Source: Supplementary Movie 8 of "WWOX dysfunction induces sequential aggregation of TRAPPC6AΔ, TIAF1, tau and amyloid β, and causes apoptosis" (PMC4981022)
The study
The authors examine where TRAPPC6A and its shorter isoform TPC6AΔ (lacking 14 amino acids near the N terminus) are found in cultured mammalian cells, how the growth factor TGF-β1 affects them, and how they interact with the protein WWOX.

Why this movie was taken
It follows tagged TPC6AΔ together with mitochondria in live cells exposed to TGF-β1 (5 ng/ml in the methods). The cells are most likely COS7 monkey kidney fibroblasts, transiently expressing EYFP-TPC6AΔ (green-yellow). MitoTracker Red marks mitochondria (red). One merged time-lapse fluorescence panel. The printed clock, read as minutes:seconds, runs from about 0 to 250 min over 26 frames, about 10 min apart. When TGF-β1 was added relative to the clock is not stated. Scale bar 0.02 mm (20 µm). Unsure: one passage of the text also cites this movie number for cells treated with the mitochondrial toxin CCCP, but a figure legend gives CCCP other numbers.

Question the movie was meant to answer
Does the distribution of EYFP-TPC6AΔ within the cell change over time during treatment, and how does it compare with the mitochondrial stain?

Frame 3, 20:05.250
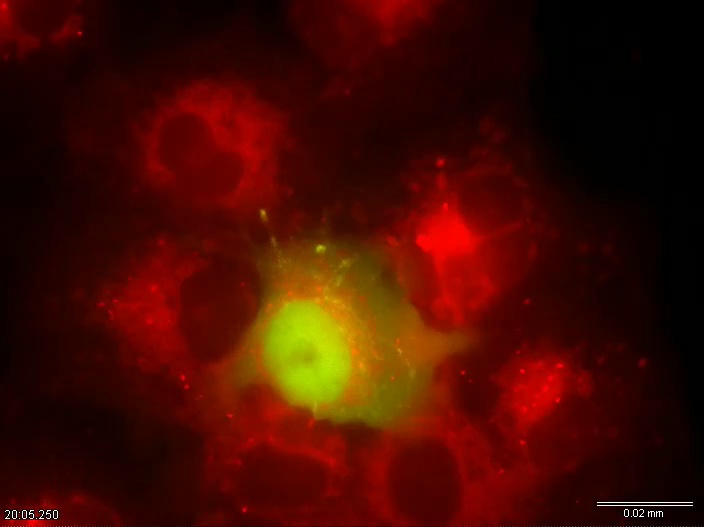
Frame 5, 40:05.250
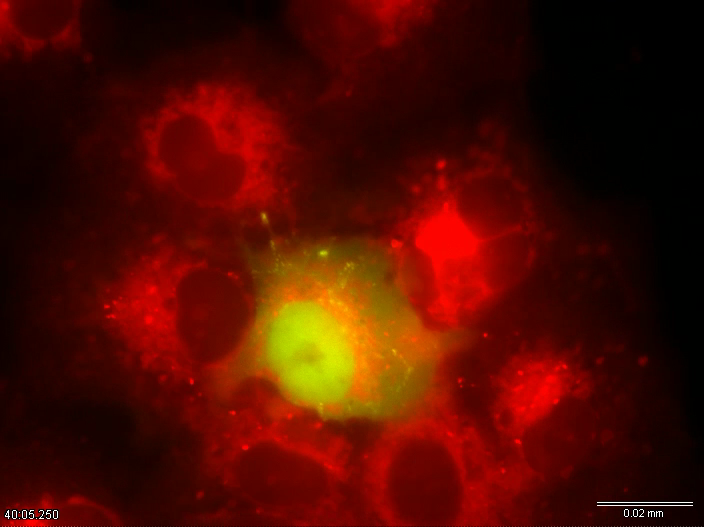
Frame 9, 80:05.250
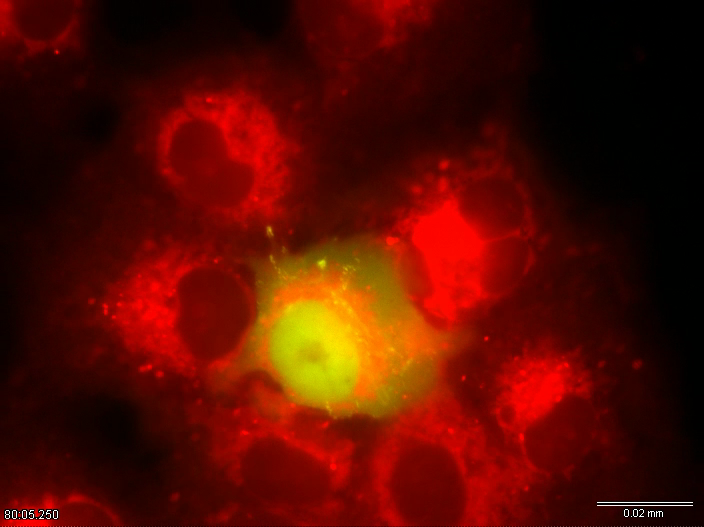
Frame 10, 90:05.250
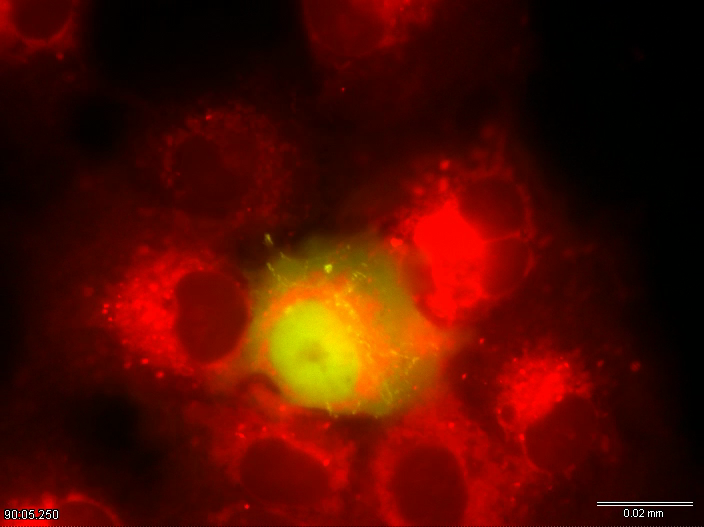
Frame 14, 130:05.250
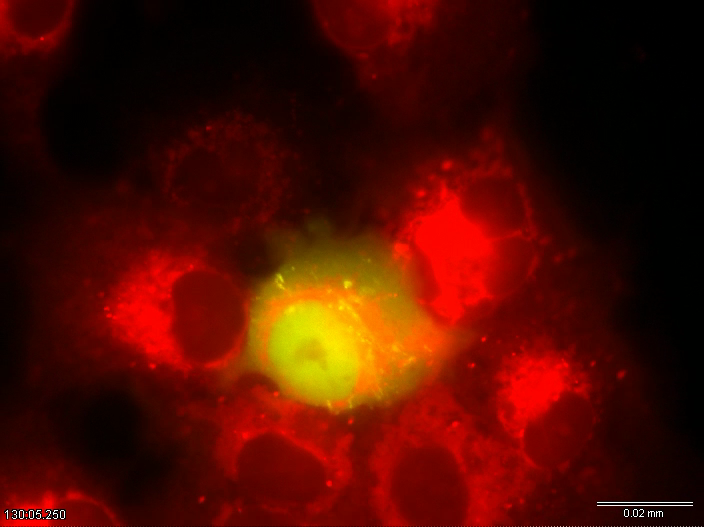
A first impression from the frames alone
One neighbour loses most MitoTracker signal within one 10-min interval and does not recover. Seen: the network is bright and textured at 80 min. By 90 min it is a faint ring of separate rounded bodies, and the haze over the nucleus and thin cytoplasm has dropped too, while adjacent cells stay bright. The ring keeps its place to 250 min without obvious disintegration. Known: energised mitochondria accumulate MitoTracker Red, and permeability transition or plasma membrane rupture can release dye. Inference: the loss across the whole cell and the remaining rounded bodies suggest an abrupt all-or-none event in one cell, not bleaching or defocus. TGF-β1, dye and light stress, or spontaneous injury could be the trigger. This cell has no detectable TPC6AΔ.

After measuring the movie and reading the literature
One bystander cell abruptly loses its red dye
One of nine visible cells, which carried no detectable tagged protein, lost about half of its red dye signal within ten minutes and never recovered, most likely because that cell suddenly died, although no death marker was recorded and the cause is unknown.

What cannot be tested comes first: no death dye, transmitted light, focal stack, fast sampling or untreated stained control is available. Mechanism and cause are therefore inference, from one event in one of nine visible cells.

The observation holds. Between 80 and 90 min a non-expressing cell, with two nuclei or a lobed nucleus, loses about half of its displayed red signal, a little more by 100 min, and stays dim to 250 min: perinuclear box 135, 70, 60, then 52-58. It had been brightening like its neighbours. Bright areas elsewhere did not change (139.7 to 139.8), and no comparable drop occurs at the other 23 steps outside the two that make up this event. A lamp, bleaching or display change is excluded.

The loss covers about 2,150 um2, the territory of a whole cell, including nucleus, lamella and thin cytoplasm. What remains is a ring of rounded granules with higher relative contrast than before, so this is not simply loss of focus. The best reading is sudden death with plasma-membrane permeabilisation, about 65%. Released mitochondrial dye should first have brightened nucleus and cytoplasm, and the thin upper region, far from the ring, lost the most (31 to 8.5).

Several checks weakened this. The fractional loss is nearly the same at all distances from the ring (0.49-0.57), so reduced widefield blur could account for some of the nuclear dimming. The residue looked motionless from frame to frame, but video compression repeats pixels there more often, and over 150 min its pattern is no better preserved (0.59) than in three live cells (0.57-0.68). Dark holes opened at the cell edge before the event, but nine gaps opened elsewhere without any cell loss. I therefore drop immobility and edge-first failure as evidence, and raise a primarily mitochondrial event, a permeability transition in a still-sealed cell, to about 25%.

The trigger is untested. MitoTracker Red with strong light can depolarise mitochondria and, at the highest dose, cause necrosis; the stain here rose under repeated exposure. Sporadic death and TGF-beta1 remain possible. Of four other movies, one carries red stain, under CCCP, and it dims across the field gradually.

The paper's text does not mention the event, and Figures 1, 2, 4, 5 and 6 do not show it. Mitochondrial rounding and dye loss around single-cell lysis are already described in pyroptosis. This is a real but ordinary single-cell event, useful mainly as a caution about stress in the recording.

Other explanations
1) Mitochondrial permeability transition or depolarisation with the plasma membrane initially intact, about 25% (raised): explains rounded granules and dye loss; nuclear and near-ring dimming could be reduced blur; a brief haze phase under 10 min would be missed. Against: large loss in thin cytoplasm far from the ring. 2) Cell leaving focus or lifting, about 5%: against, remnant is relatively sharper and holds its place; no z-stack. 3) Retraction or movement alone, about 3%: nuclei and ring stay in place. 4) Bleaching, lamp or display change, under 1%: confined to one footprint. 5) Killing by contact with the expressing cell's process, about 1%: one coincidence; the process was present from frame 1.

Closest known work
Nearest: PMC6294780 (passages opened), single-cell pyroptosis in macrophages: CMXRos-stained mitochondria round and fragment before rupture (n=50), TMRM lost on average about 20 min before rupture. Same: one cell's mitochondria round up and a mitochondrial dye is lost around lysis. Differs: inflammasome trigger, Sytox Green, 3-min frames; no evidence of pyroptosis here. PMC6009383 (abstract record opened): CMXRos plus laser causes potential loss, necrosis only at the highest irradiation; same dye class and possible trigger, deliberate dose. PMC11853634 (passages opened): imaging with MitoTracker Red, CMXRos or TMRM gives reversible beaded mitochondria; no whole-cell loss. PMC4480731 (passages opened): same group's COS7 bubbling death, marked by a nuclear bubble not seen here. PMC11567556 (passages opened): light-dose-dependent stress in organoids. Left as new: nothing beyond one unreported example in this movie.

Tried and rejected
Rejected as causes: global intensity step, duplicated frames, saturation, simple defocus. Rejected from my own first draft after a check: (a) near-arrest of organelles as evidence of death, because codec repetition is higher there and the 150-min correlation is not above three live cells; (b) edge holes as a precursor, because similar gaps open without loss; (c) nuclear dimming as strong evidence against purely mitochondrial loss, because fractional loss is nearly uniform and blur can contribute. Dye transfer to neighbours: surrounding rim fell 70 to 63 instead of rising. The footprint detector found the known event; in Movie 11 it flags large areas only late, during rounding and defocus, so it is not specific there.

